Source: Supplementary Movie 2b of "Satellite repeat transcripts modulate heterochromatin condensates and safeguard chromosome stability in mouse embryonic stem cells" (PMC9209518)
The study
The authors image heterochromatin in mouse embryonic stem cells (E14Tg2a line) and test how RNA transcribed from major satellite repeats (MSR) affects its physical properties, nuclear organisation and chromosome stability.

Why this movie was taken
It is part of the basic description of chromocenters, the nuclear bodies where constitutive heterochromatin of different chromosomes clusters. One representative live cell, with no RNA depletion mentioned, expresses doxycycline-induced TALE-MSR-mClover (green), a fluorescent protein that binds MSR DNA and so marks chromocenters. This is the segmented version of the signal; the green bodies are segmented chromocenters. Single panel. The legend gives one image every 2 min for 60 frames (2 h), played at five frames per second. The printed clock runs from 0:00:02 to 0:00:39, which does not fit that interval and may simply count frames, so real time is uncertain. The printed scale bar is 3 µm in the first frame and 2 µm in the last, so the magnification of the view changes.

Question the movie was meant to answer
How do individual chromocenters behave over time in a living cell, in position, shape and number?

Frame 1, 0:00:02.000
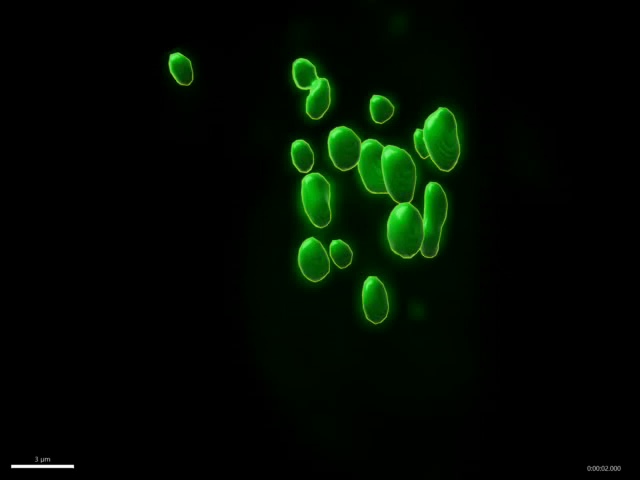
This mouse embryonic stem cell gathers the pericentromeric heterochromatin of its chromosomes into chromocenters. Each is a cluster of major satellite repeats from several chromosomes, known from other work to be packed with H3K9me3-marked nucleosomes and HP1 proteins and to be transcribed at low levels. TALE-MSR-mClover binds the repeat DNA itself, so its signal reports where the satellite DNA lies, not how compact or silent it is. Because the repeats stay attached to chromosome arms, chromocenters should be tethered: able to jostle, deform and sometimes touch, but not to wander freely. With no RNA depletion mentioned, this cell shows that baseline behaviour, and the movie asks whether chromocenters keep their position, shape and number.

At the start the satellite DNA is divided among about 16 segmented bodies, far fewer than the cell's roughly 40 chromosomes, consistent with clustering. They range from compact ovals to a rod and a bent body, roughly 1–3 µm long, though their shared elongation may partly reflect poorer axial resolution. Several appear to touch, including a joined pair at one edge; these could be fusing, separating or merely overlapping in projection. One body lies nearly 6 µm from the rest and may belong to a neighbouring nucleus.

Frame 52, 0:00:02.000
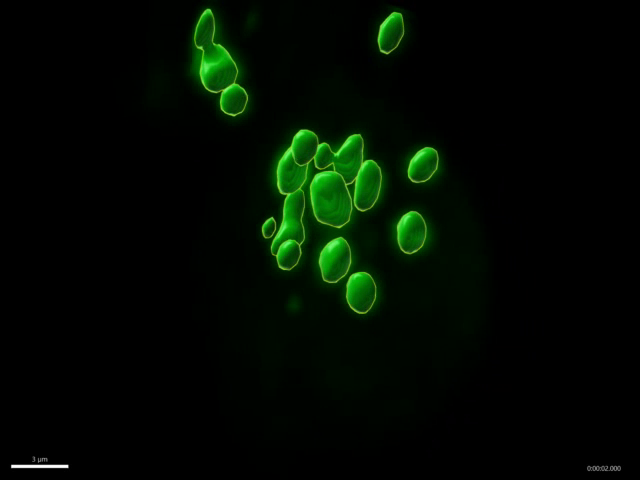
The chromocenters have not demonstrably moved: the clock stays at 0:00:02 while the whole set turns together, with near and far bodies sweeping in opposite directions, as expected if the viewpoint is rotating around a single time point. What this shows is how the cell arranges its satellite DNA in three dimensions.

Many contacts seen earlier were only overlap, as the large central chromocenters separate when viewed from another side. A small hidden one also emerges, so the earlier count of 16 becomes about 17. Two connections persist: the waisted pair, and a small chromocenter joined to a larger neighbour by a narrow neck. These could be clusters merging, splitting or stably linked, though segmentation can bridge close neighbours. The rod stays elongated and constricted, perhaps because it contains several pericentromeres. The outlying body remains far from the cluster, so a neighbouring nucleus is still plausible. Dynamics cannot yet be judged.

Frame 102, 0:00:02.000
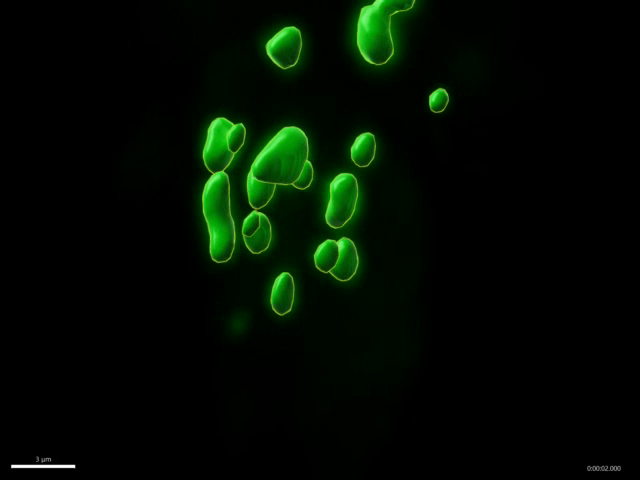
The chromocenters still show no demonstrable movement of their own: the clock remains at 0:00:02, and bodies keep crossing in opposite directions as the view turns. Their apparent partings and pairings are therefore geometry, not fission or fusion, and the count stays close to 17.

The new angle shows which contacts are real. The round chromocenter beside the waisted pair stands well apart, and the tiny one near the rod passes in front of it and away, so both are separate clusters. The waisted pair stays joined. The narrow-necked pair now lies nearly end-on, with its small lobe in front, so that link can't be checked here. The rod looks longer, smoother and gently curved, weakening the earlier impression of a strong constriction; it may still hold several pericentromeres.

A faint unsegmented spot below the cluster turns with the rest. It is possibly a small satellite focus below threshold, which would make the count a minimum.

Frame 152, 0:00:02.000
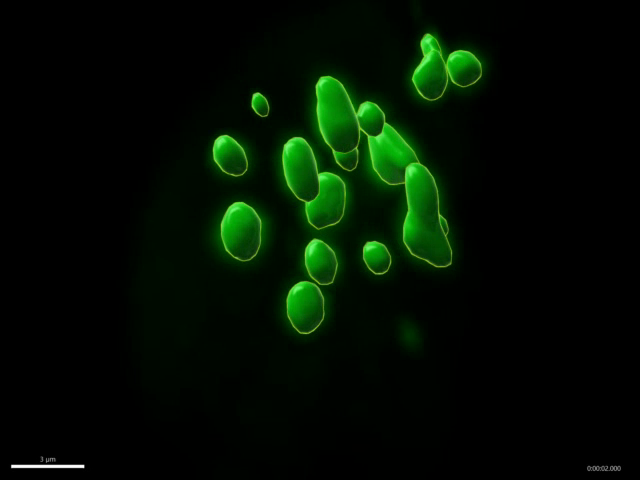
The chromocenters still cannot be said to have moved, because the clock stays at 0:00:02 and their crossings fit the turning view. About 17 lobes remain visible, and the faint subthreshold spot turns with them.

The turn does settle the narrow-necked pair. Seen side-on, its small lobe stays joined to the large chromocenter by a thin bridge, through several angles, so this is not overlap. Satellite chromatin may run between two clusters there, as in partial fusion or separation, although segmentation of blurred signal could still create such a thin link.

The rod narrows above a broader end in this view, so my previous note discounted its constriction too readily; it may be two partly merged clusters. A dim haze, probably unbound reporter in the nucleoplasm, fills a smooth oval around the main group and so outlines the nucleus. The round chromocenter and waisted pair lie at or beyond its edge as the view turns, and the outlying body has looked separate too. These outliers probably belong to a neighbouring nucleus, which would leave about 13 bodies in this one.

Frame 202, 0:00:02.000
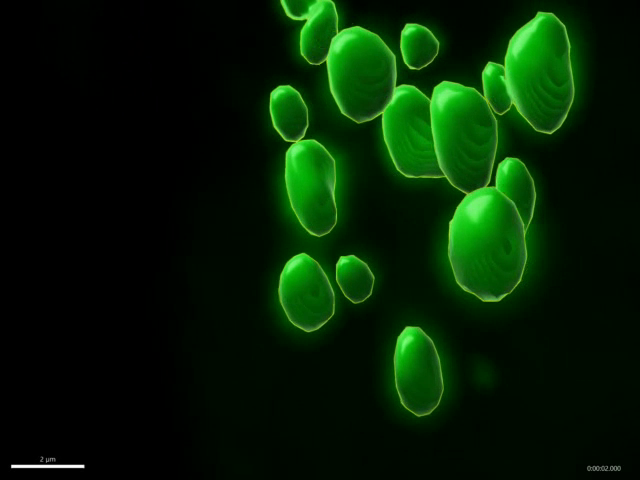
The cell's chromocenters still show no demonstrable movement, growth or fusion: the clock stays at 0:00:02, and their swelling and crossings fit a turning view that is also closing in. Near chromocenters enlarge most, so this is not a gain in satellite DNA. Only about 15 lobes are now visible, because a small peripheral chromocenter has left the view and the tiny one beside the rod is hidden, so the count stays near 17.

The tiny chromocenter does come clear of the rod partway through the turn, confirming it as a separate cluster. The rod keeps a waist from several angles before turning partly out of sight, strengthening the idea of two joined satellite clusters. The narrow-necked pair still touches when its small lobe reappears on the other side, consistent with a real bridge. Stepped ridges across the larger bodies probably reflect optical sectioning, not chromatin folds.

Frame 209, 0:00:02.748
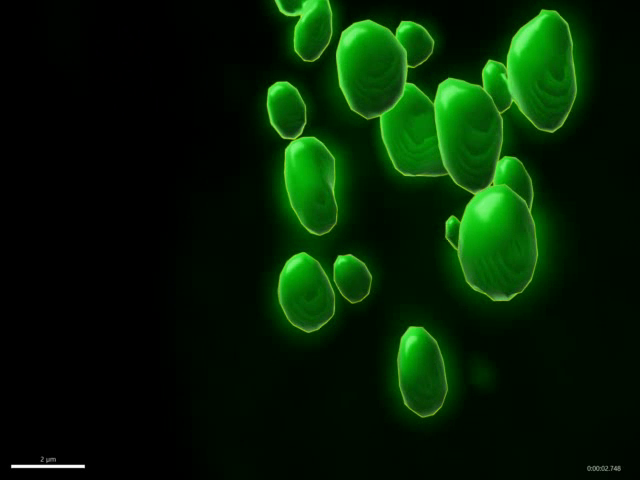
The cell's chromocenters keep their number and arrangement as the clock finally starts to run, reaching 0:00:02.748, less than one step. A tiny satellite body appears beside the large lower chromocenter, but it comes into sight while the clock still reads 0:00:02, as the view turns. It is therefore uncovered rather than newly formed or budded, and is probably the tiny cluster last hidden near the rod. That makes about 16 visible lobes, still consistent with 17.

The large chromocenter loses a small surface pit and the ridges on a central one rearrange, while their outlines barely change. This is not reshaping of satellite chromatin: the unsegmented companion movie of the same cell still shows the same image, so only the rendered surface under a slowly turning view has changed. The narrow-necked pair remains in contact. The chromocenters' own dynamics have therefore not yet been sampled, and nothing here tests whether they are tethered.

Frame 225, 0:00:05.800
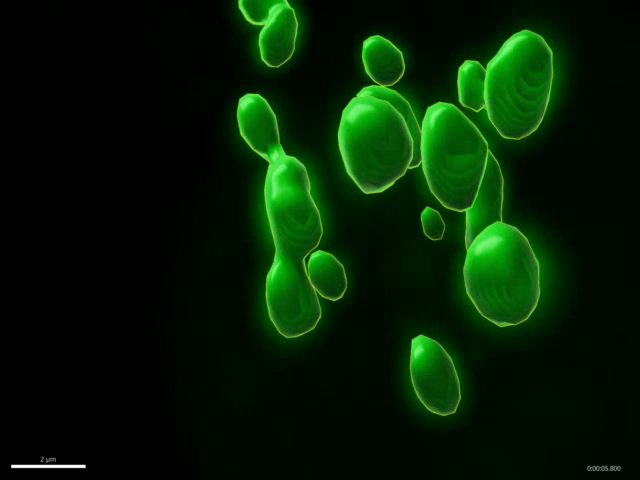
Three neighbouring chromocenters now join end to end, the first merger-like change with the view essentially steady. The lowest first forms a point toward the middle one. One step later the middle one gains a broad neck to the small upper one, and the next step brings a wide bridge below while the upper neck thins. These tethered clusters were probably brought together by chromatin motion, letting their satellite chromatin touch and partly coalesce, perhaps helped by HP1 and other cross-linking proteins. Blurred signal filling narrow gaps could make the same bridges, so mixing is unproven. A small chromocenter alongside the chain stays separate.

The rest also moves between steps: one large chromocenter travels about 2 µm in projection and covers its central neighbour, while the tiny body comes clear of the large lower one. Near bodies mostly shift against deeper ones, so nuclear rotation probably explains much of this, with local movement added. If the clock counts images, this took about 6 minutes.

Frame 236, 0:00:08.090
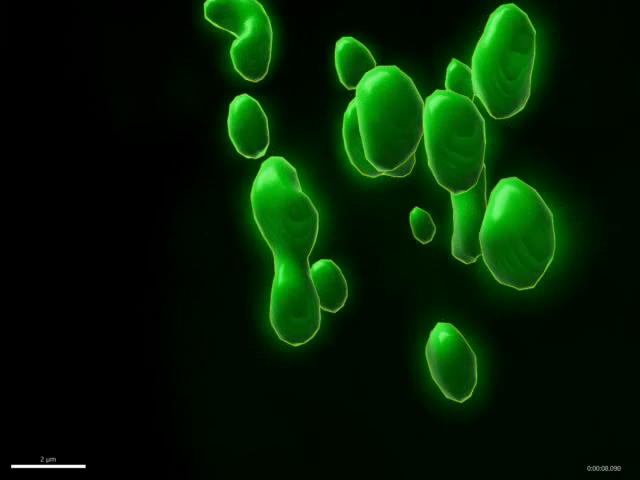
The satellite clusters make and lose contacts within minutes: the merger-like chain from my last note has partly come undone. Its small upper chromocenter stays attached by a neck that thins, then stands clear with a gap in the last step, while the middle and lower clusters keep a broad waisted connection. A brief second bridge forms between a small chromocenter and its large neighbour at the opposite side of the group, but is no longer evident at the end, when part of that contact is hidden. Chromosome tethers probably pull such weakly joined clusters apart before they coalesce, though marginal segmentation could also make necks come and go.

The large near chromocenters first shift one way, then back by roughly 1–1.5 µm while deeper ones barely move. This reversal suggests the nucleus rocks, carrying its chromocenters together, rather than each wandering freely. If the clock counts images, this took about 5 minutes. No cluster clearly appears or disappears.

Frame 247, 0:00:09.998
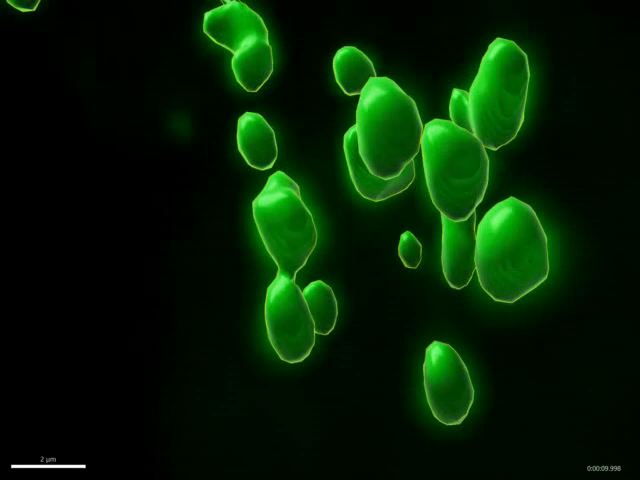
The cell's merged chain continues to come apart. The middle and lower chromocenters, joined by a broad waist in my last note, are now linked only by a thin neck, and the upper one remains detached. All of this happens in one step near clock 9, about 2 minutes if the clock counts images. Such a contact could be satellite chromatin stretched as the tethered chromosomes pull apart, although a small drop in blurred signal would narrow a segmented bridge just as abruptly. The bent chromocenter gains a sharper crease in the same step, perhaps two linked lobes becoming distinct.

All the clusters shift the same way by roughly 0.2–0.9 µm, which points to motion of the nucleus or cell, or stage drift. The shift is uneven: the large central body moves less than the one behind it, exposing more of that body, so some rotation or local motion is added. A body appearing at the far edge was probably carried into view. The faint spot beside the chain may be a subthreshold satellite focus, but its origin is unclear.

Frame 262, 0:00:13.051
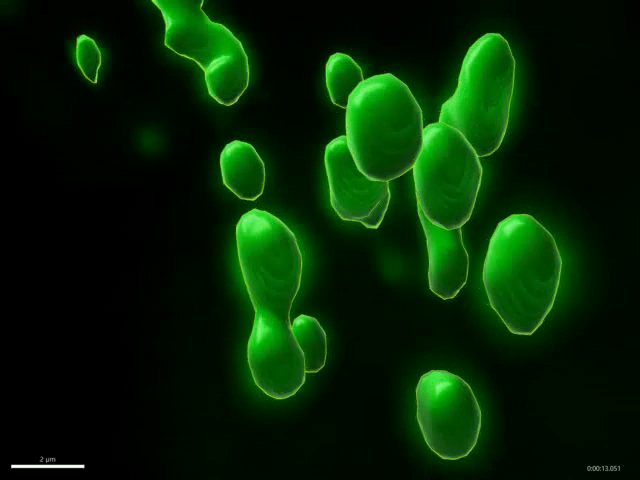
The cell's middle and lower chromocenters part in outline and then rejoin. The neck breaks completely, a broad waist returns within one step, narrows, then broadens again, all in about 6 minutes if the clock counts images. In the unsegmented companion movie of this cell, the signal between them never disappears: it dips to about a third of the lower cluster's peak at the break and recovers to about half. The two clusters probably stay close enough for satellite DNA to remain in partial contact, with small changes crossing the segmentation threshold.

That threshold also affects the count. The tiny central body loses its outline while its haze remains, so its satellite DNA has not dissolved. A peripheral focus gains an outline for a different reason: it brightens almost threefold over two steps and has a straight cut edge, as if carried into the imaged volume.

Most clusters shift together by almost 1 µm in one step, pointing to nuclear or cell motion, or drift. The large lower chromocenter also draws away from the rod-like body beside it, opening a gap of about 0.5 µm, which suggests local motion or nuclear rotation as well.

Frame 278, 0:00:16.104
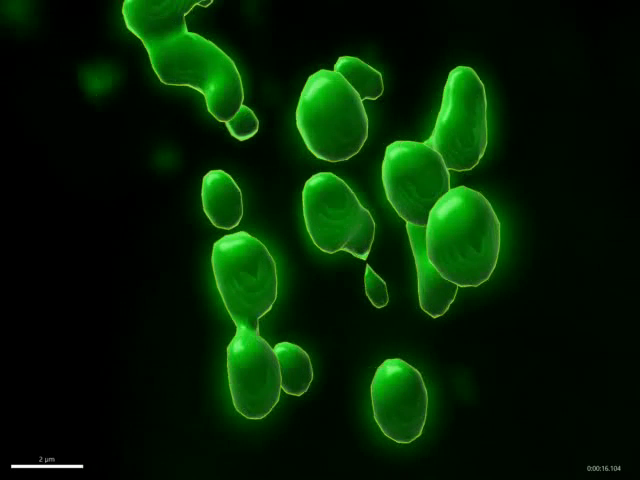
The nucleus shifts and probably turns, carrying its chromocenters with it: near ones move sideways by about 1.5–2 µm and deeper ones less, although the close viewpoint exaggerates near motion. The haze outlining the nucleus shifts the same way, so this is not each cluster wandering alone. A small deep chromocenter disappears behind a large one and re-emerges on its other side. It sits beyond that haze, probably in the neighbouring nucleus, so it also shows one nucleus passing another. The large chromocenter now overlaps the rod, so the gap I noted before probably reflected rotation more than local separation.

The chain keeps making fleeting contacts. Its upper and middle clusters touch at a point, then part one step later as the waist below thins to a neck. These clusters stay close without fully coalescing.

The tiny central body regains its outline where haze had persisted, then lies almost tip to tip with a spur from its neighbour. The peripheral focus dims, loses its outline and leaves haze, probably by moving out of the imaged volume. A small body newly visible beside the bent chromocenter could have crossed threshold, been uncovered or split off.

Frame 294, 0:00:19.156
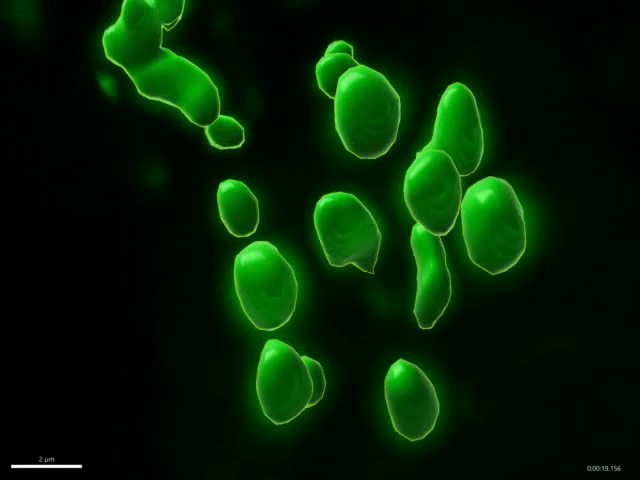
The nucleus and its neighbour probably move relative to each other. The main group's nearer chromocenters shift about 0.5–1 µm one way, while the small deep chromocenter and the bent one move 0.5–0.7 µm the other way. Both of those lie beyond the haze that outlines the main nucleus, so opposite motion does not require one nucleus to rotate, although it may turn as well. The shift uncovers the rod and brings the deep chromocenter out on the opposite side of its large neighbour. It now appears as two small lobes, either a split or a second cluster revealed.

The chain again makes and breaks contact in outline. The upper cluster briefly touches the middle one and parts, while the middle–lower neck narrows to a point, thickens, then breaks, leaving a gap of about 0.3 µm. Yet in the unsegmented companion movie the signal there stays near 43% of the lower cluster's peak throughout, so this break is mostly a threshold effect rather than a separation.

The tiny central body loses its outline but leaves haze, and a faint focus beside the chain is outlined for only one image around lasting haze. The small body at the bent chromocenter's tip persists, so it is probably a real cluster.

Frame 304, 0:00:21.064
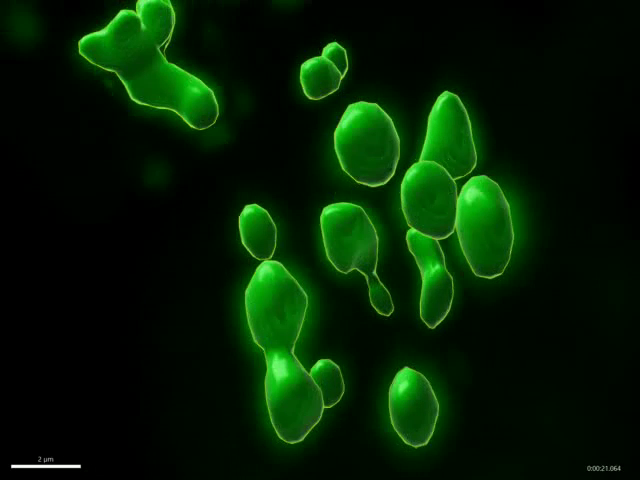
The satellite clusters reconnect. In the first of two steps (about 2 minutes each if the clock counts images), the middle and lower chromocenters rejoin through a broad waist, which persists as the upper one touches the chain in the second step. The signal between them in the unsegmented companion movie rises to about 60% of the lower cluster's peak, so this is a stronger contact than before.

The tiny central body also regains its outline, now joined to its neighbour's spur by a thin thread that becomes shorter and thicker. Haze already marked the body's place, so the spur connected to an existing focus rather than budding a new one. The thread may be stretched satellite chromatin or segmented blur.

The large near chromocenter beside the rod moves about 1 µm and then back, and the rod is uncovered and covered again, fitting a rocking nucleus more than steady rotation.

The small body at the bent chromocenter's tip loses its outline but leaves haze. The bent body's new side lobe is a separate, bar-shaped cluster of the neighbouring nucleus: a dim groove, less than half as strong as either body's peak, divides them, although the segmentation draws one outline around both.

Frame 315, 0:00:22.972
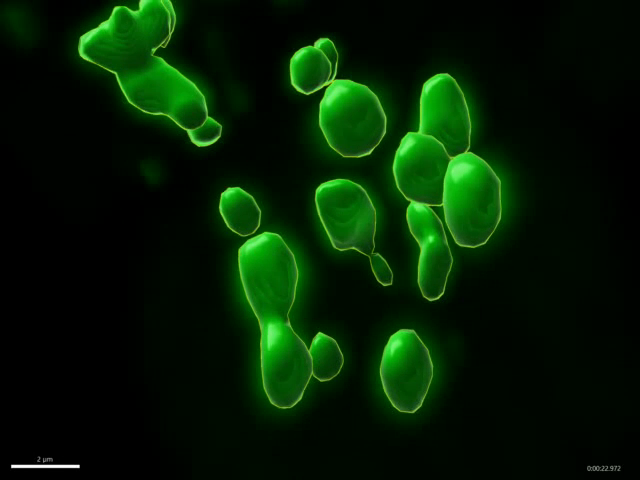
The main group of chromocenters moves as a unit, mostly by 0.8–1 µm in the same direction and in a single step (about 2 minutes if the clock counts images), the only new image here. The small two-lobed cluster moves only about 0.3–0.4 µm and the bent one goes a different way. Simple stage drift would not produce this difference. Both lie beyond the haze that outlines this nucleus, so the nucleus most likely moved against a neighbour that largely stayed put.

In the same step the chain's upper cluster parts from the middle one, while the middle–lower waist holds, so these two links behave independently. The thread from the spur to the tiny central body narrows almost to a point in outline, but the signal there is unchanged in the unsegmented companion movie, so the connection itself has not weakened.

The small body at the bent chromocenter's tip regains its outline where haze persisted, again suggesting an existing focus crossing threshold rather than new budding. No full merger or lasting split is evident.

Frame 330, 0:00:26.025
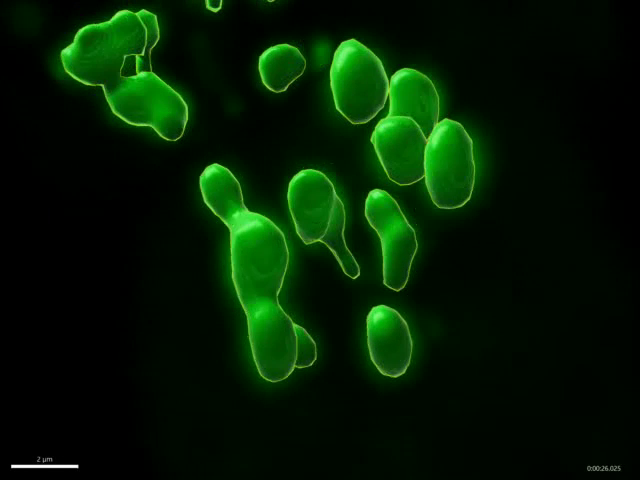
The spur and the tiny central body now form one continuous tail. The pinch fills in one step and the tail lasts to the end of the interval, about 6 minutes or more if the clock counts images. In the unsegmented companion movie the dip between them, about 60% of the tiny body's signal before they first connected, has almost gone, so this is a fair candidate for lasting joining of satellite clusters, although blur could still fill the neck.

The chain stays changeable: its upper cluster touches the middle one, parts, then rejoins through a broad neck, while the middle–lower waist widens and narrows without breaking. The side lobe of the bent chromocenter ends up outlined as a bridge around a small gap. The companion movie shows two separate bars with a dim groove between them and no loop, so the bridge comes from segmentation. One lobe of the deep pair loses its outline but leaves haze, another threshold effect.

The large near chromocenter moves about 1.4 µm and back while the deep pair shifts half as far. The bent cluster follows some of these moves but not others, as expected if two nuclei share cell or stage motion and also move separately.

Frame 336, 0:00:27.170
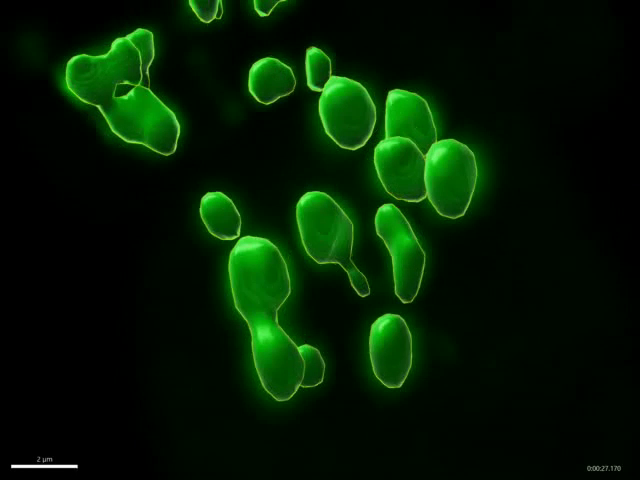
The satellite clusters loosen several contacts in a single step (about 2 minutes if the clock counts images), after barely changing. The chain's upper chromocenter loses its broad neck and sits just above the middle one, while the middle–lower waist narrows but holds. The chain does not lengthen as this happens, so there is little sign of the upper cluster being pulled away. A weak satellite bridge probably thinned, or its blurred signal fell below threshold.

The tail also pinches back to a thread beside the tiny central body, though its underlying signal falls only slightly and the link survives. The lost lobe of the deep pair regains its outline from haze, again a threshold effect. The gap outlined within the bent chromocenter shrinks to a slit, but this lies between two already separate bars and probably reflects dim signal between them, not folding.

All clusters shift the same way by about 0.3–1 µm, most in the large near one, which separates from its neighbour. The bent one in the neighbouring nucleus moves almost equally, so cell motion or stage drift probably carried everything together. The close viewpoint makes near bodies appear to move further, and some rotation may add to it.

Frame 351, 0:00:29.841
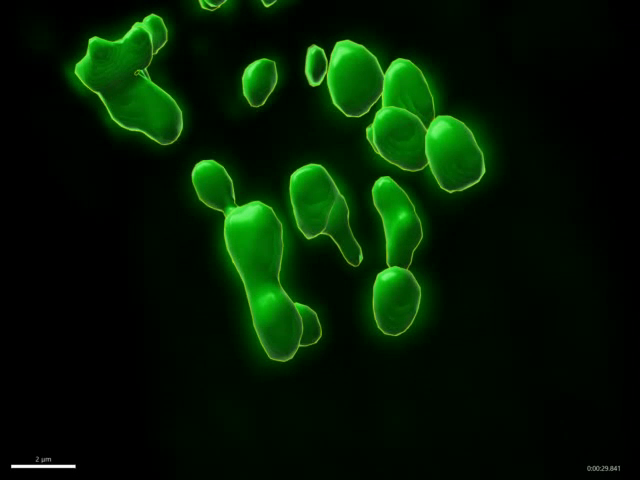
The chain's middle and lower chromocenters join more firmly. Their waist broadens in one step, and in the unsegmented companion movie the signal between them rises from about half to about 70% of the lower cluster's peak, the highest so far, so satellite chromatin is probably filling the contact.

Other weak links tighten in the same step, reversing the loosening in my last note: the upper chromocenter regains a thin neck, the tail to the tiny central body fills in, the small deep lobe regains the outline it lost one step before, and fine strands return across the notch between the bent chromocenter's two bars. Since these lie far apart and in two nuclei, the small simultaneous changes favour a shared change in focus or signal near threshold over independent merging.

The isolated oval chromocenter beyond the rod's free end shifts about 1.5 µm and the rod about 0.9 µm the same way, closing the gap until they meet in projection; they may be touching or only overlapping. The deep lobe ends almost where it began while its large neighbour moves about 1 µm, fitting motion of one nucleus against another. A small body beside a central chromocenter was probably uncovered or crossed threshold.

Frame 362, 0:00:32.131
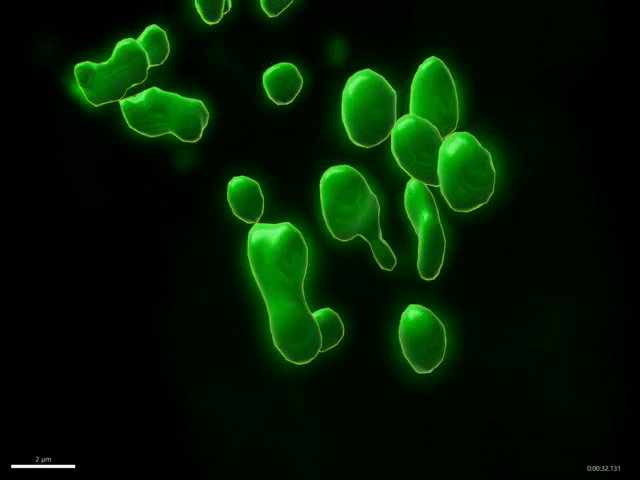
The cell's middle and lower chromocenters continue to coalesce over three steps (about 6 minutes if the clock counts images). Their waist widens, and in the unsegmented companion movie the signal between them climbs to about 90% of the lower cluster's peak, leaving little dip. Unlike the earlier flickering necks this runs in one direction, so it is the best candidate yet for true merging, perhaps by satellite chromatin mixing across the contact; blur could exaggerate it.

The bent chromocenter's outline comes apart in the same interval: its notch opens into a slit, then a hole framed by thin strands, and finally the two lobes touch at only a point. This is not fission of one body. The two bars were already divided by a dim groove, whose signal now falls from about half to a quarter of theirs, so a weak contact or blurred overlap loosens between clusters of the neighbouring nucleus.

Elsewhere, the chain's upper cluster detaches in the first step and touches again in the last. The tail stays joined but pinches slightly. The deep lobe loses its outline, leaving haze, another threshold effect. The isolated oval chromocenter and the rod end about 0.8 µm apart, so their meeting was overlap or brief contact, not merging.

